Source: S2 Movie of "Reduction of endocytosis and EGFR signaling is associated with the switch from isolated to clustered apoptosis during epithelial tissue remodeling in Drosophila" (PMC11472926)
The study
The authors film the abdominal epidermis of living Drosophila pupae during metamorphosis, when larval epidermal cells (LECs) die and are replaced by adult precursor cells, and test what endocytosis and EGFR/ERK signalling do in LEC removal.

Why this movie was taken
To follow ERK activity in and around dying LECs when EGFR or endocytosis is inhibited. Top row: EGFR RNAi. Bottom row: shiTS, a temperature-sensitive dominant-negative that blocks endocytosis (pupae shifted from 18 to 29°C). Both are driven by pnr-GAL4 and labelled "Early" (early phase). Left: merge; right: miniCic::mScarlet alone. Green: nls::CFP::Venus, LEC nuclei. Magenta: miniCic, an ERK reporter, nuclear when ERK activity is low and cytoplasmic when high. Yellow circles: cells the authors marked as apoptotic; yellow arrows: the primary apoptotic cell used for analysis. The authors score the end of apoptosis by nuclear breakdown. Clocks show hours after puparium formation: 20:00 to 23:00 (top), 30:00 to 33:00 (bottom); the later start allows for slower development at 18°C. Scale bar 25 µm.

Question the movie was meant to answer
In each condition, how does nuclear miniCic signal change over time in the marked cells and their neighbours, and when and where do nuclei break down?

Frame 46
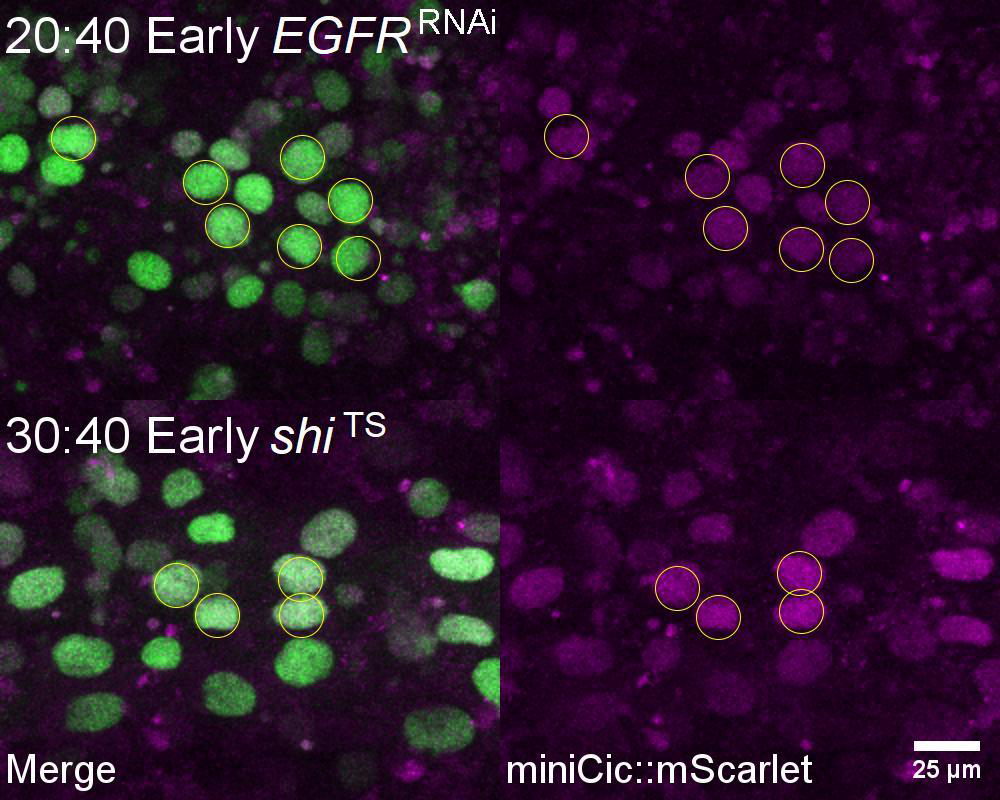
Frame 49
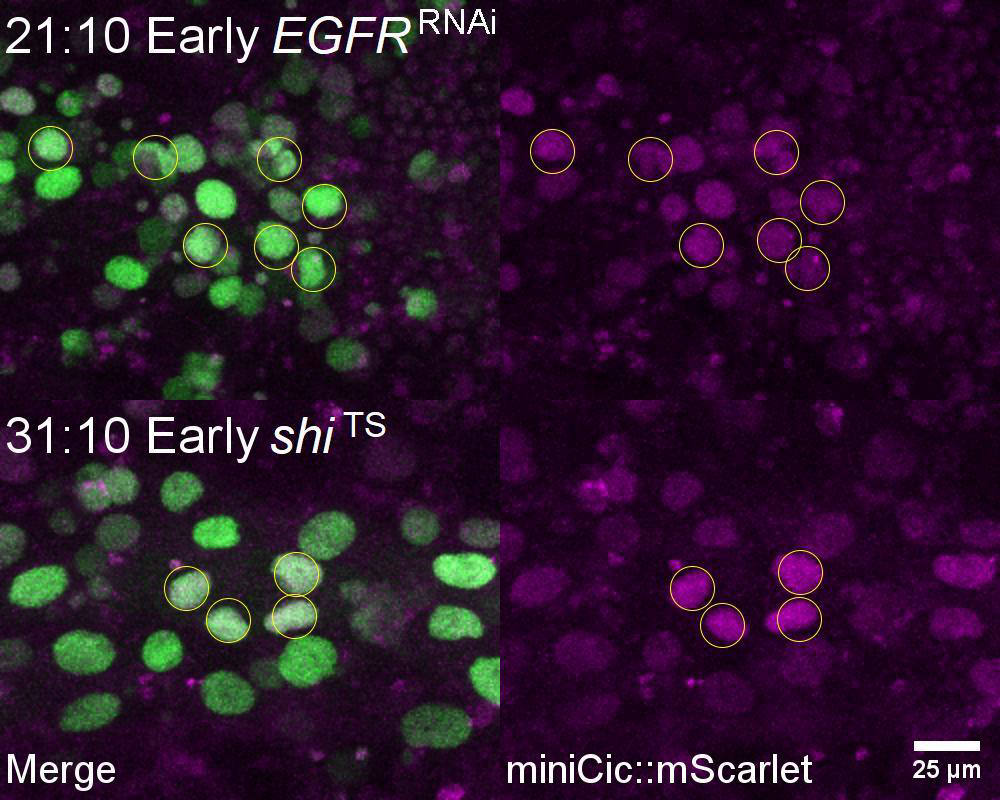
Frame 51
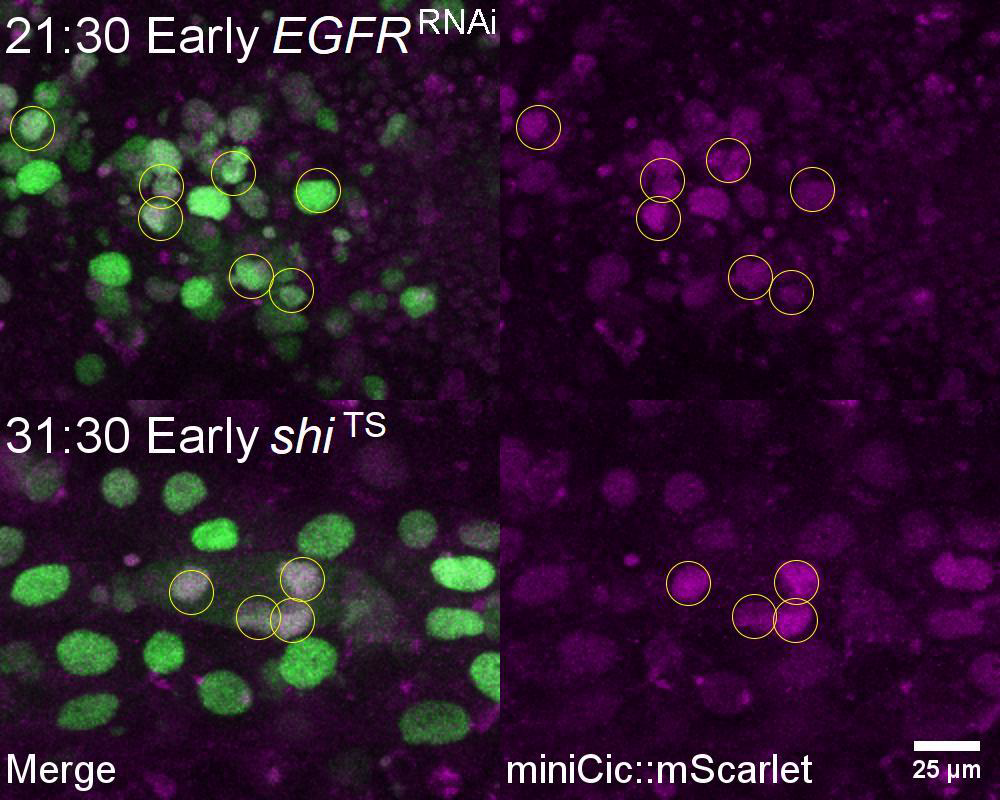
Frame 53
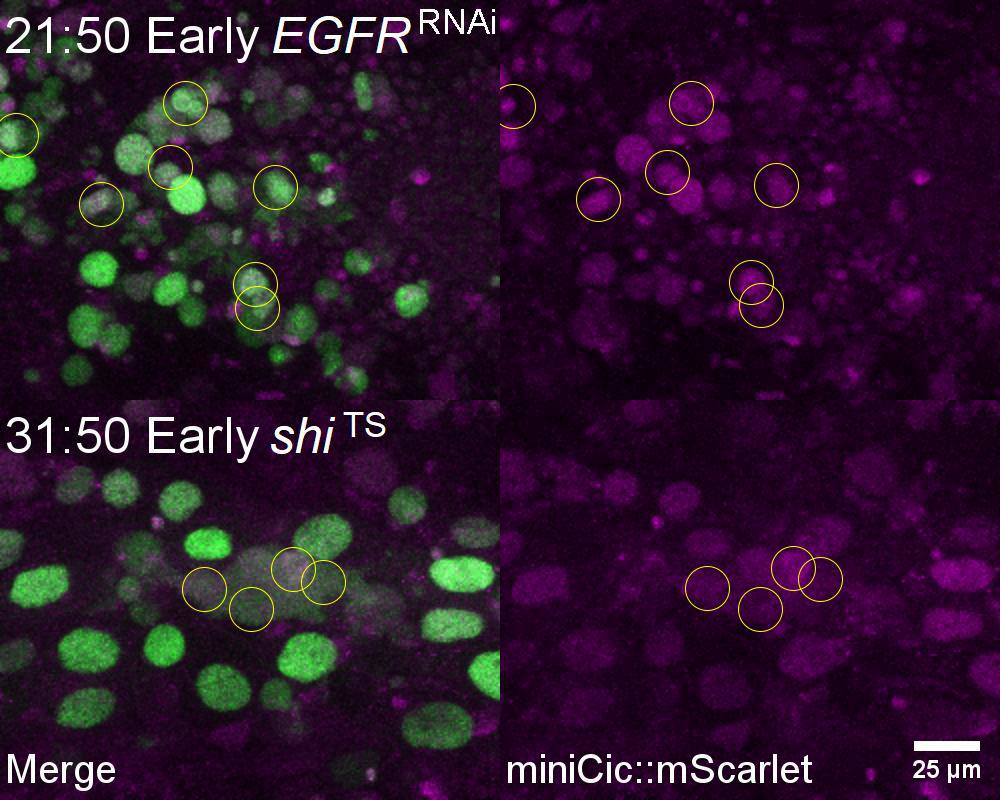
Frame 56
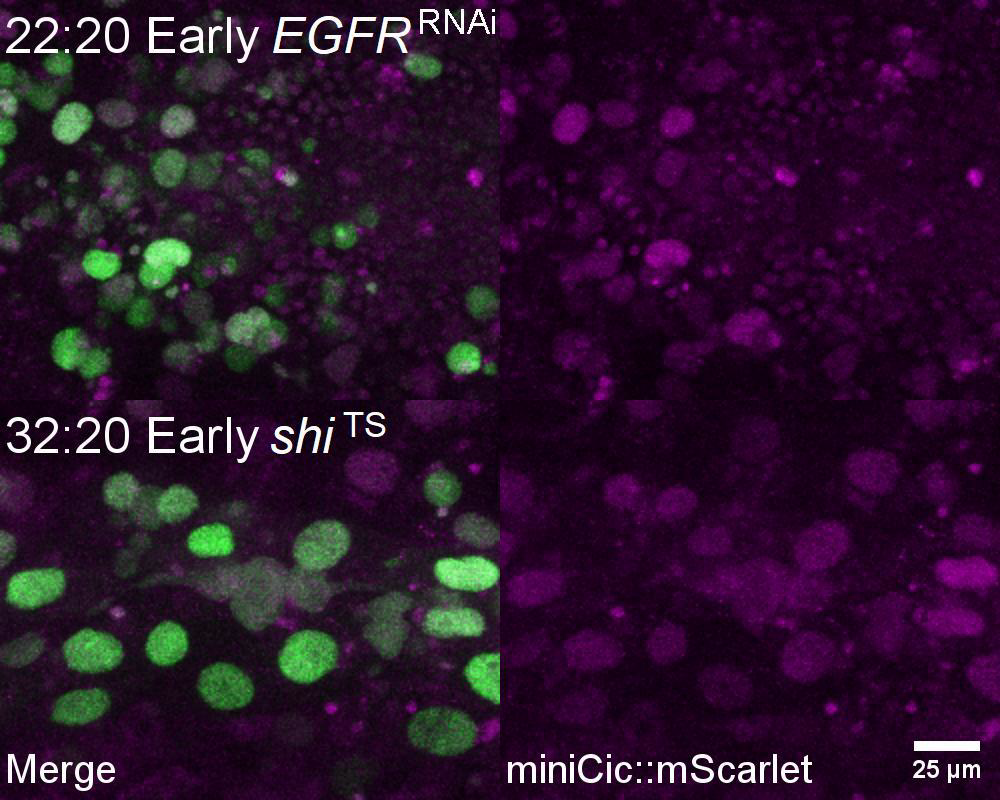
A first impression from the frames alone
Four nuclei leak into one undivided haze and collapse almost together, as a syncytium would. Seen: from 31:20 Venus fades from all four nuclei while one continuous haze appears with no visible partitions. Three nuclei lose their outlines between 31:40 and 31:50, the last by 32:00, and the remains form one smooth mass. Marked nuclei also slide toward each other within the hazy region before collapse. Established knowledge: Drosophila epidermal cells can fuse in other settings, such as wounds. Inference: the dying LECs may share cytoplasm, before or during death, which would synchronise caspase activity and explain both clustering and free nuclear movement. Separate cells leaking at once under a shared cue would look similar. The notes report a similar case in a late-phase control, so dynamin block need not be the cause.

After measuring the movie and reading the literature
Dying nuclei in clusters may share one cell
In two filmed groups of dying larval skin cells in the fly pupa, several nuclei emptied into one continuous pool, so some 'clusters of dying cells' might be single cells with several nuclei, although no film shows nuclei and cell membranes together.

First, what is missing: nothing here shows nuclei and membranes together, so whether dying larval cells share cytoplasm is untested. The paper's one outline series shows an internal line inside a dying EGFR RNAi cluster and two sealing points, which speaks against that cluster being wholly undivided.

The observation itself holds. In the shiTS row, all four marked nuclei lose Venus together while a smooth spindle with a sharp rim fills between them. Venus there stays near 20 until 31:00, reaches 41 at 31:20 and 74 at 31:50; outside it stays below 10. The haze is nearly even in frames 50 and 51, with no step between nuclei, but graded in frame 52, dimmer at the left. The resolution would reveal cells of different brightness, not a thin wall between equal ones. Three of the four nuclei move farther (5.1-11.4 um in 40 min) than any of nine unmarked nuclei (1.7-3.8 um).

One event in S1 repeats it without any block of dynamin: six nuclei around a continuous haze in a late control. There, tissue drift prevents a claim about sliding. Stills in the supplement show similar hazes in control and EGFR RNAi. A lone dying nucleus makes only a small haze.

I first took the matched reporter levels of the four nuclei as strong support, because few random quartets are as even (joint p=0.0016). A fairer test weakened this. Among equally compact quartets, 44% of nine were as even in Venus two hours before collapse, and 6-7% in later frames; those quartets overlap the marked one. The four also rank near the top for miniCic, as expected of cells chosen because they die. Matching no longer decides the question.

My leading explanation, at about 45%, is one multinucleate cell present before the leak. Separate cells dying on a shared cue is close behind at 35%, and fusion or membrane loss only during death has 17%.

The authors define clusters by loss of three or more neighbouring nuclei and say membranes were not fully investigated. They do not raise shared cytoplasm. Larval epidermal cells forced to persist in the adult do become multinucleate, and wounded pupal notum cells mix cytoplasm before borders vanish. What would be new is such a cell in ordinary metamorphosis, dying as one unit. Photoactivated cytoplasmic GFP in one cell before leakage, with nuclei and outlines, would settle it.

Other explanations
1. Separate cells dying on a shared cue (about 35%). For: authors' reading; S5C internal line; miniCic rises before death in single cells too; the fair matching test does not separate the readings; equal leaks hide membranes. Against: no step in level in frames 50-51 while nuclei empty; sliding.
2. Membranes lost or cells fusing only during death (about 17%). For: the rebuttal says nuclear breakdown occurs with plasma membrane breakdown; frame 52 is graded. Against: the haze is already even in frame 50, before collapse.
3. Overlap, projection or defocus (about 3%). Against: sharp rim, unmarked nuclei unchanged.
4. Dynamin block prevents membrane separation. Not required, since one late control looks alike; a contribution cannot be excluded.

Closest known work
Nearest opened: PMC8126450. LECs forced to persist in the adult form multinucleate cells with each other and with adult cells; normal larvae do not. Same cell type. What is left as new: multinucleate LECs in ordinary pupal metamorphosis, dying as one unit; this is untested.
PMC13597085 (opened): wound-induced syncytia in pupal notum; cytoplasm mixes more than 10 min before borders vanish. Different tissue and trigger.
PMC7860123 (abstract only): wound-induced syncytium in adult epithelium.
PMC3314956 (abstract only): LEC migration and apoptosis; opening does not mention fusion.
PMC4558245 (Wang et al. 2015, integrin adhesions suppress syncytium formation in larval epidermis): could not be opened; known only by its title in the reference list of PMC8126450.
PMC11472926 (source, opened): clustered apoptosis as separate cells.

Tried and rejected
Venus and miniCic matching as proof of sharing: weakened by the compact-quartet test and by miniCic rank, so no longer relied on. Late-control Venus matching: uninformative, as nearly all nuclei are equally bright (CV 0.05, p=0.41). Late-control sliding: confounded by drift. Repeated frames: only the title and held first frame. Saturation: minor. Automatic circle detection failed. EGFR RNAi row: too crowded. Haze areas: rough, include debris and nuclei. S6 and S3: cannot test. S4B: too coarse.

